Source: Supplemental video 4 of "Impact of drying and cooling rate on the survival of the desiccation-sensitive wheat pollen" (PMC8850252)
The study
The authors dry mature wheat pollen slowly in air or fast in a stream of dry air, then cool and rewarm it at different rates, measuring water content, viability and thermal behaviour. A light microscope with a temperature-controlled stage is used to watch the grains.

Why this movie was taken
It is one of six recordings pairing a drying treatment with a cooling rate. Pollen of spring wheat line TRI 3633 is dusted dry on glass; no fluorescent marker or stain is described. Single transmitted-light view; red text gives the phase (cooling or heating) and temperature in °C. Fast programme: 20 to −40 °C at 150 °C per min, 3 min hold, back to 20 °C at 150 °C per min. The supplement list says fresh pollen; the order in the main text suggests pollen fast-dried for 5 min, so the treatment is unsure. Described as real time; elapsed time and scale bar not seen. The field can shift because of movement in the chamber.

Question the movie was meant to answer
What changes, if any, are visible in and around the grains during fast cooling and warming, and at what temperatures?

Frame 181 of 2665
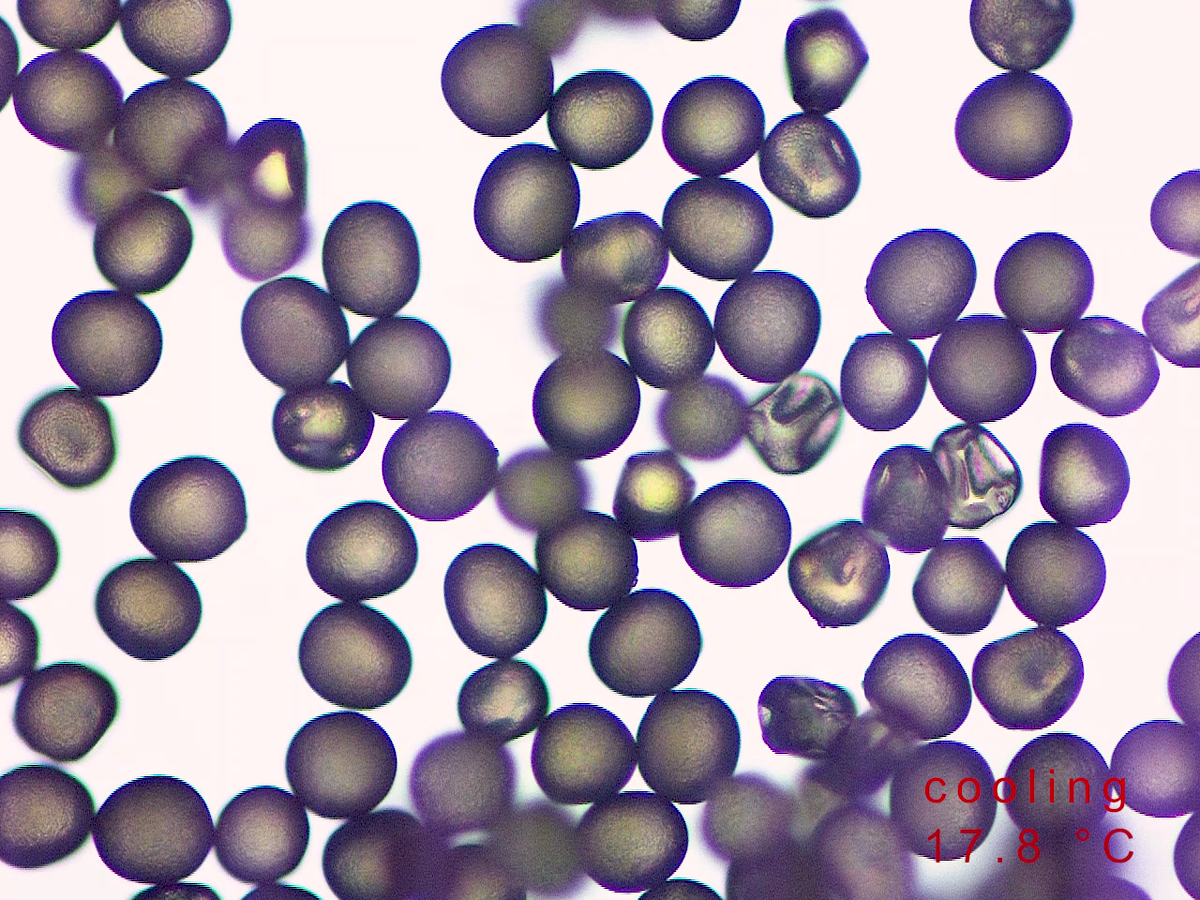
Each body here is a wheat pollen grain: a vegetative cell which, in mature wheat, carries two sperm cells and is packed with starch and other reserves inside an intine and a tough sporopollenin exine with a single pore. On a stigma it would take up water and push a tube out through that pore. Wheat pollen is shed with much of its water still inside and is short-lived (PMC6987437), so its vacuoles and cytoplasm hold water that can freeze. The movie's title card says these grains were flash-dried, so they have probably lost part of that water. The run asks whether cooling at 150 °C per minute lets the rest crystallise, which would probably rupture membranes, or whether it supercools or vitrifies.

At 17.8 °C cooling has barely begun and the grains should still be fully liquid inside; none shows abrupt darkening, and no frost lies between them. Most are plump, round to oval and evenly dense, as expected of starch-filled cells that still hold enough water to keep the wall stretched. A minority are dimpled or angular, probably from water loss, and a few are crumpled and translucent, probably aborted or emptied grains. Brief drying therefore seems to have affected grains unequally, and intactness does not prove viability.

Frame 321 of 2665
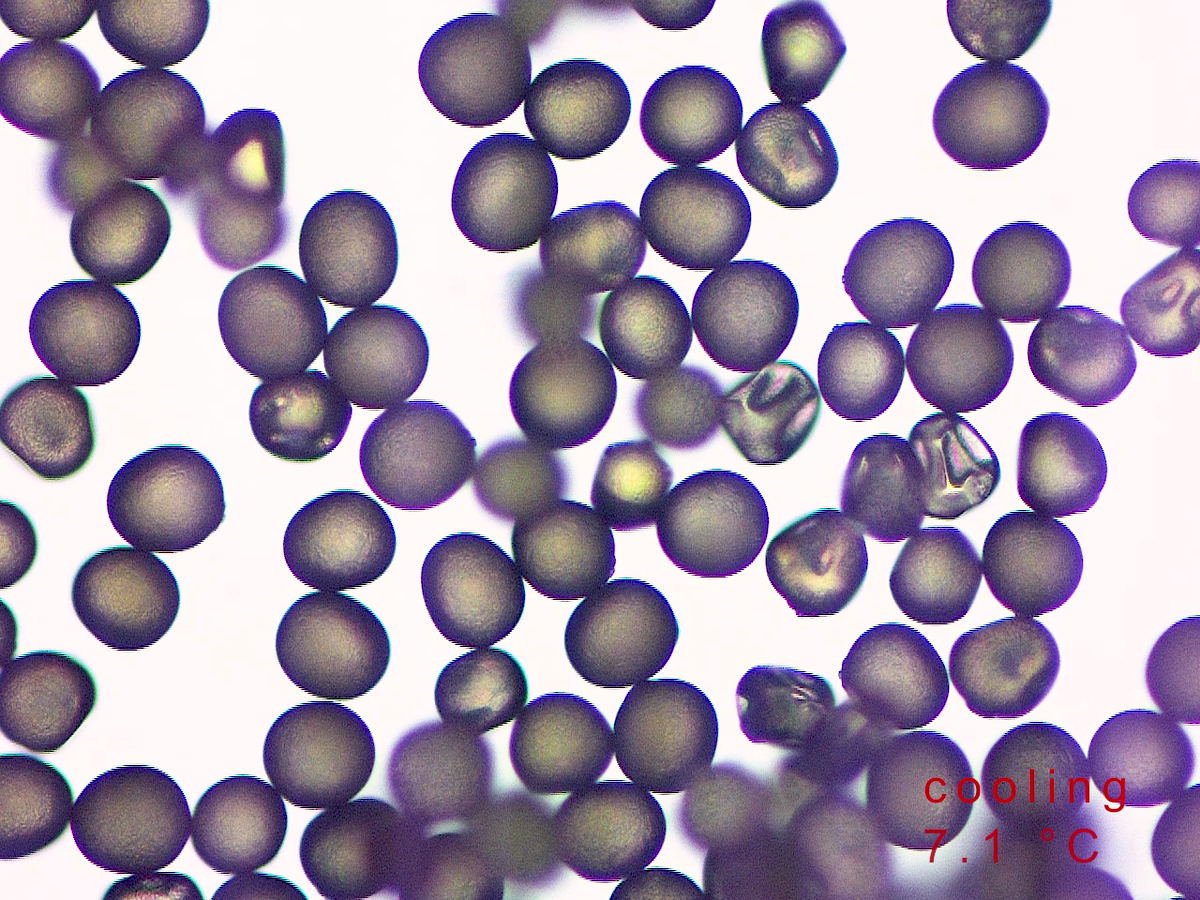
The pollen grains pass from 17.8 to 7.1 °C without visible change, as expected while their water is still above its melting point and ice cannot form. Plump grains keep their outlines and even density, dimpled ones keep the same dents, and the crumpled grains stay translucent. All shift together while keeping their neighbours, so the stage or chamber moved and the cells did not.

The stable shapes show that no grain lost or gained enough water to bend its wall during this short drop. No droplets appear on the glass between grains, so there is no visible sign of chamber moisture condensing there to wet them or later seed frost from outside. Inside, metabolism and cytoplasmic movement are probably slowing and membrane lipids may be starting to pack more tightly, but transmitted light cannot show either. This stretch therefore serves as the liquid baseline against which any freezing below 0 °C can be judged.

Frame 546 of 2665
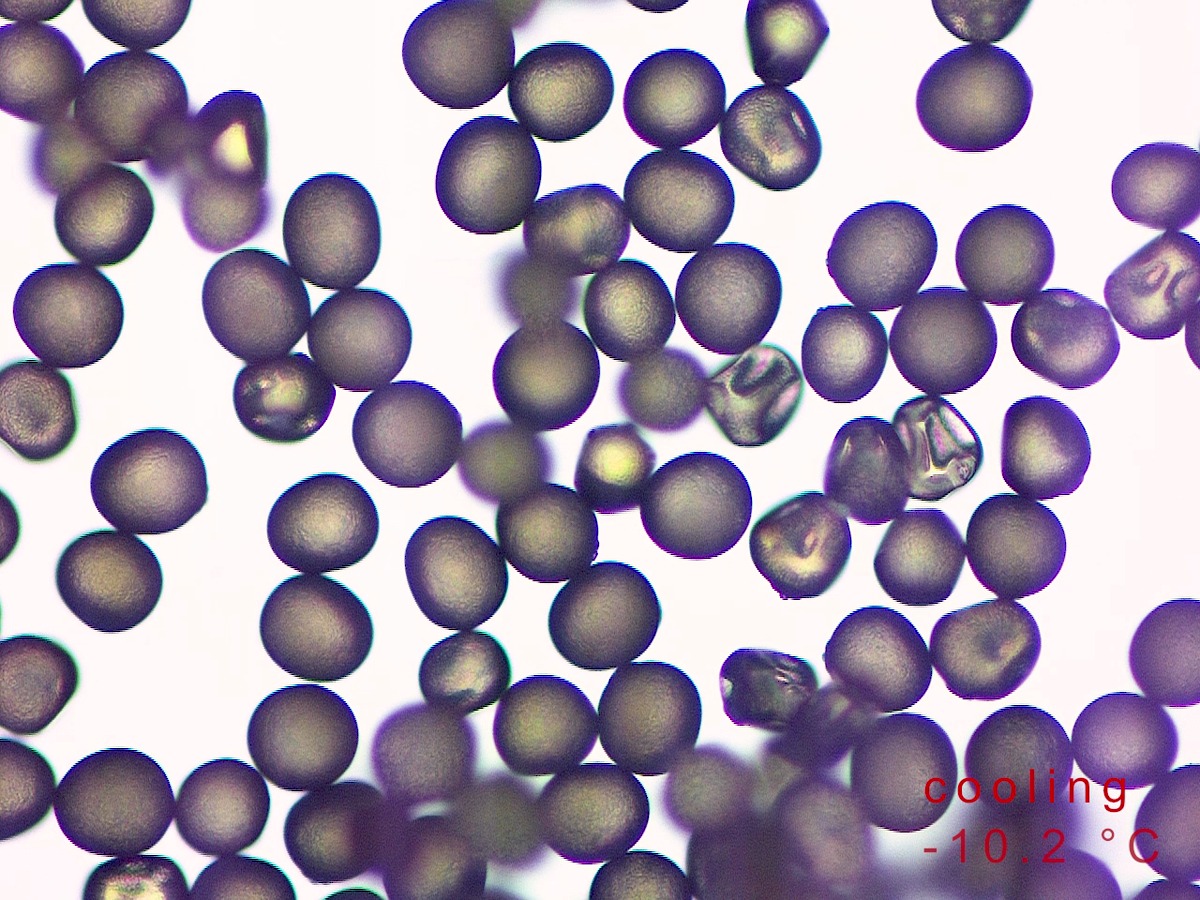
The pollen grains cross 0 °C and reach −10.2 °C with no visible sign of freezing. Plump grains keep their smooth outlines and even density, dimpled grains keep their dents, and none darkens suddenly, as would be expected if many small crystals formed and scattered light.

Dissolved sugars and other solutes lower the melting point of the cell's water, probably by several degrees and further if these grains were dried. In well-hydrated grains, the water at −10 °C is therefore probably supercooled: cold enough to freeze, but lacking a crystal nucleus. Each grain is a tiny separate compartment dusted dry on glass, so an efficient nucleator is unlikely to be present in every one, and no frost is evident between them to seed freezing through the wall or pore. The unchanged sizes also argue against water leaving the cells to feed ice outside. Little freezable water, or ice too fine to scatter light, could look the same.

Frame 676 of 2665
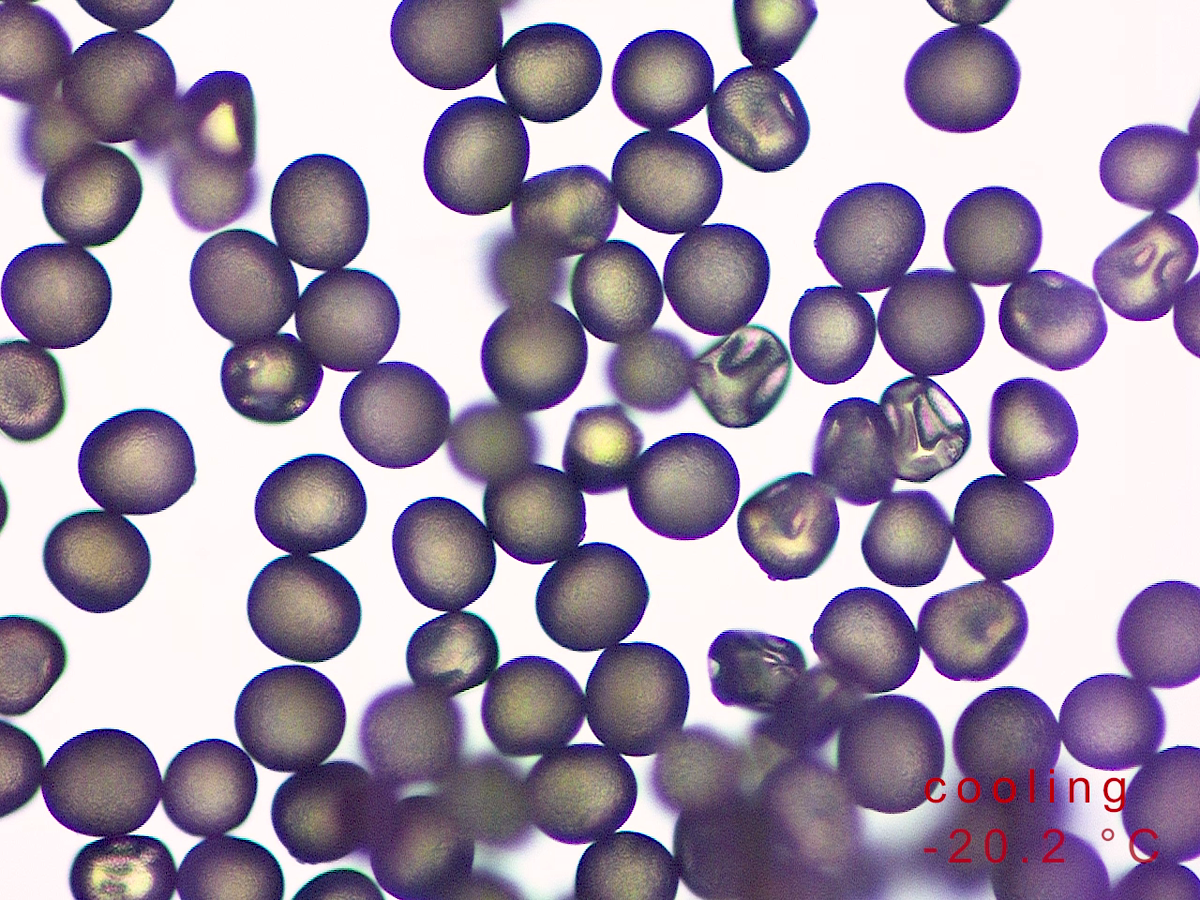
The pollen grains reach −20.2 °C still without any visible freezing, so whatever freezable water they hold has probably supercooled further. No grain darkens, swells or cracks, and plump and dimpled grains alike keep their outlines and texture. No frost appears on the glass between them.

At the programmed rate these ten degrees pass in about four seconds, leaving little time for a nucleus to form in any one grain or for water to leave through the membrane. Cold is also making the sugar-rich cytoplasm more viscous, which would slow crystal growth, although −20 °C alone is unlikely to turn a well-hydrated cytoplasm into glass.

The driving force for ice keeps rising, so supercooled grains should become more likely to freeze, each on its own. That not even one plump grain has visibly changed fits either a lack of effective nucleators or water content lowered by drying; the images cannot separate these, or exclude optically silent ice.

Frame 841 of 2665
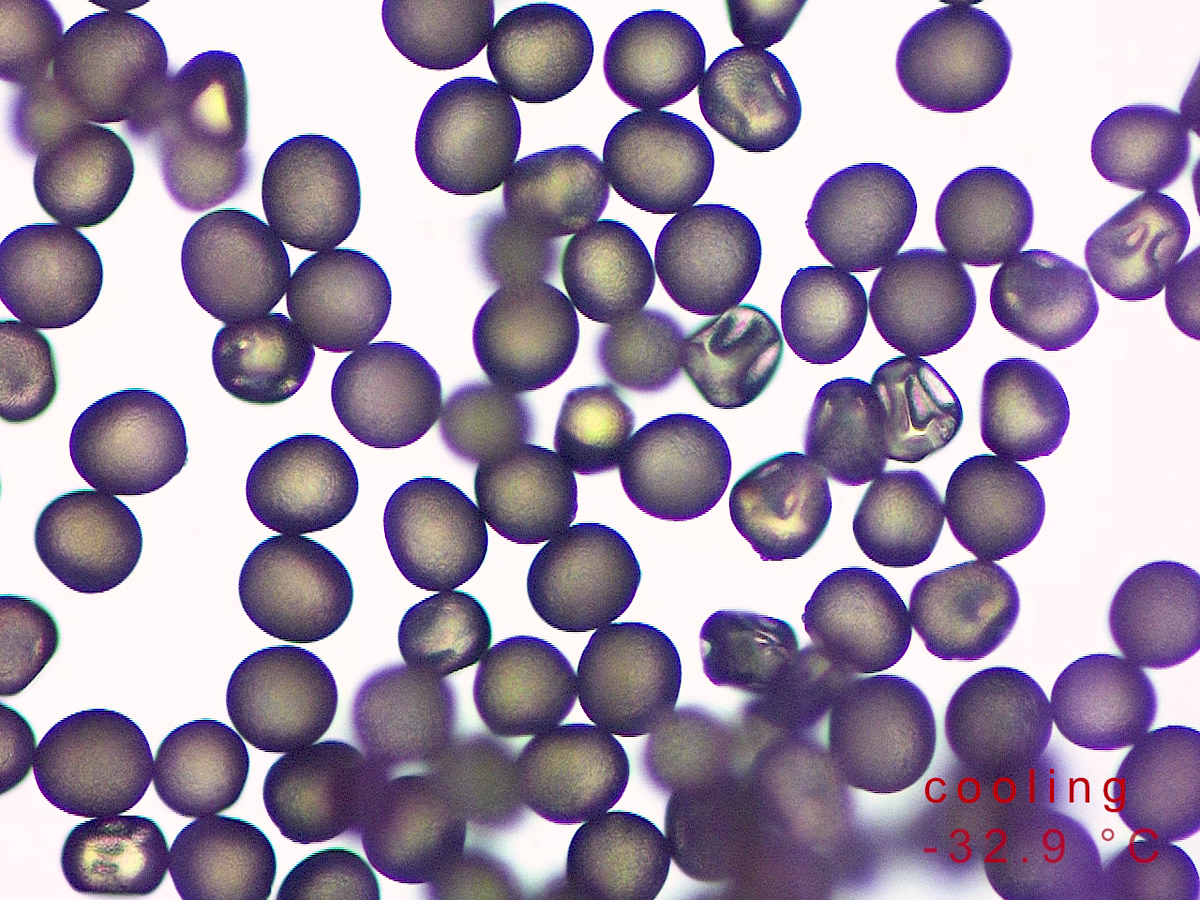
The pollen grains cool from −20.2 to −32.9 °C with no visible freezing event. Plump grains keep their density and outlines, dimpled grains keep their folds, and no frost appears between them, so there is no sign of rupture or of water leaving to feed ice outside.

Any liquid water inside is now deeply supercooled and closer to the range, near −38 °C for small volumes of pure water, where ice can form without a foreign nucleus. Solutes push that limit lower. Well-hydrated grains carrying different nucleators would be expected to freeze one by one over a spread of temperatures, so the continued absence of even scattered darkening makes low freezable water somewhat more plausible, without proving it. Mature wheat pollen is also packed with starch granules that already scatter light, which could hide fine ice. Rewarming may be a better test, since small crystals can coarsen and become visible before melting.

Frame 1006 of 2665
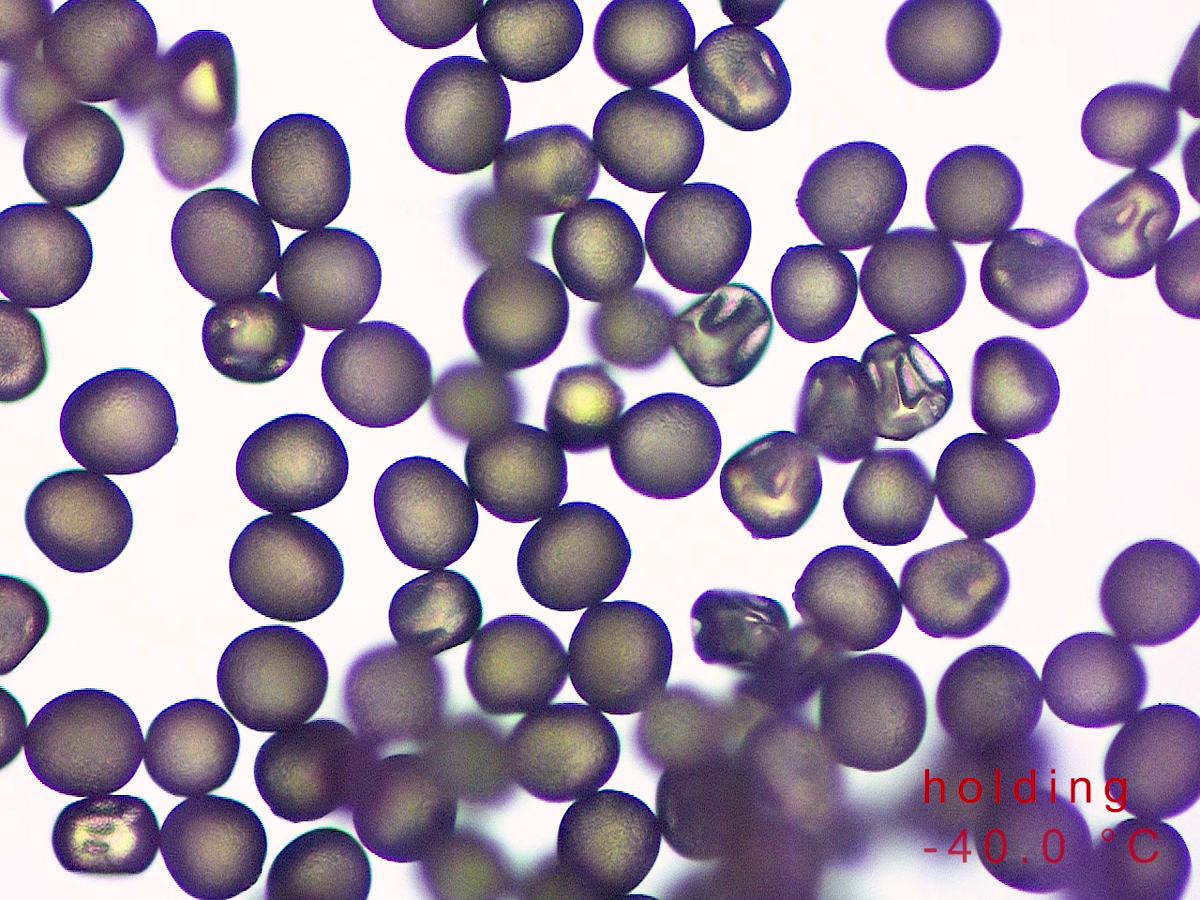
The pollen grains reach −40 °C and begin the hold with no visible freezing. Plump grains keep their density and smooth outlines, folded grains keep the same creases, no frost appears between them, and their only movement is a shared drift.

They have now passed about −38 °C, but this does not prove that they lack freezable water. In other solutions, solutes lower the limit for freezing without a nucleator by more than they lower the melting point, so a sugar-rich cytoplasm could still be supercooled here. Partial drying would lower that limit further and could bring the cytoplasm close to a glass, though nothing visible marks such a change.

The hold changes the test: cooling no longer increases the drive to freeze, so any new ice would depend on waiting time. Only the start of the hold has been seen, probably a few seconds, so delayed freezing remains possible. Ice hidden by starch is also still not excluded.

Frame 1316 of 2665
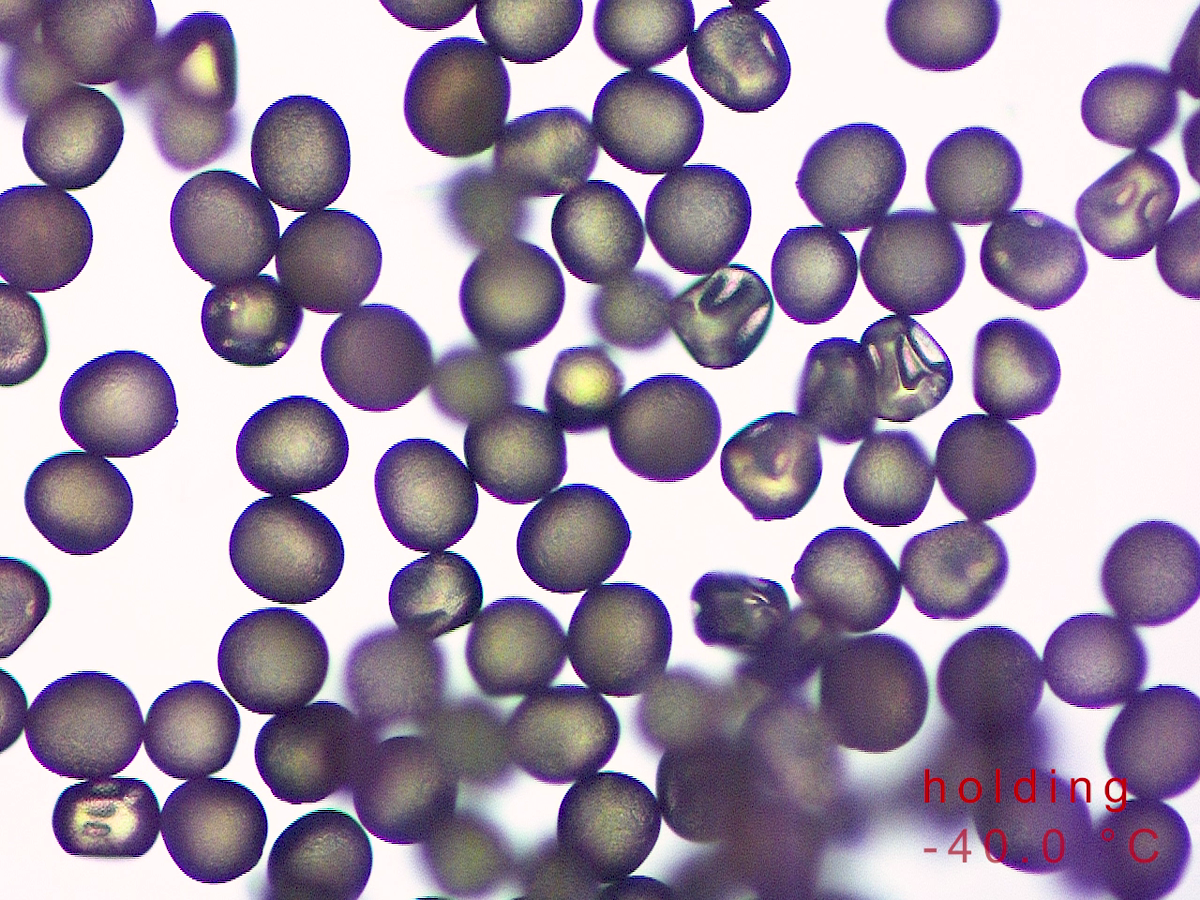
Ice is probably now forming inside some of the pollen grains, one at a time, while the caption stays at −40 °C. Seven scattered plump grains, of about fifty in view, have turned dark and dull and lost their pale centres, as expected when many small crystals scatter transmitted light. For most of the interval nothing changed: the first grain darkened about 10 s into the hold, judged from the programmed rate, and six more followed in the next camera picture. This delay fits chance nucleation in supercooled water. The grains could also lag behind the captioned stage temperature at this cooling rate, so some drive to freeze may still be building up.

Darkened grains lie beside unchanged ones, even in contact, so ice does not appear to spread readily from wall to wall. The affected grains are round and full, probably the wettest; the folded, water-poor grains look the same. None bursts or visibly swells, though crystals could still be tearing membranes inside an intact exine.

My earlier leaning toward little freezable water now looks wrong for these grains. The unchanged plump grains may still be supercooled, drier or hiding finer ice.

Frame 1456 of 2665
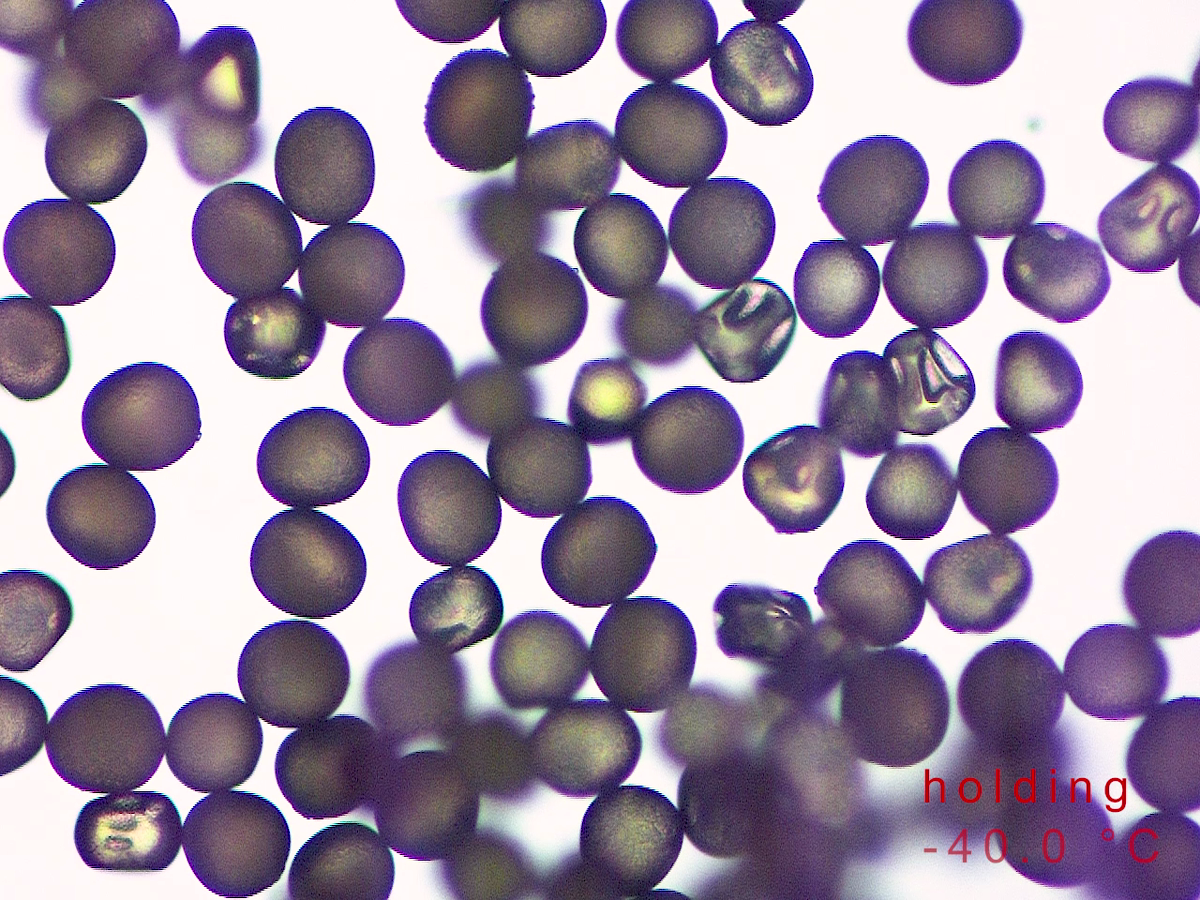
Freezing has spread from a few pollen grains to most of the plump ones while the caption stays at −40 °C: about 26 more darken within roughly 4 to 5 s. Each grain keeps its pale centre for a while, then turns dull from one camera picture to the next, about a second apart, and stays that way, as expected if a nucleus is slow to form but ice then fills the cytoplasm fast. Within one touching column, the two lower grains darken about two seconds before the top one, so a frozen neighbour does not freeze a cell promptly through the wall, although slower seeding cannot be excluded.

The grains show no rupture, and their width stays within about 1%, so the exine holds any damage inside. Folded grains and a few plump ones remain unchanged, probably with less freezable water or, in the plump ones, still supercooled.

One early-darkened grain has gained a finely serrated outline, and a faint speck has appeared on the open glass. Both are probably frost, fed by chamber vapour or by water leaving cells, and they arrive together with the wave of freezing.

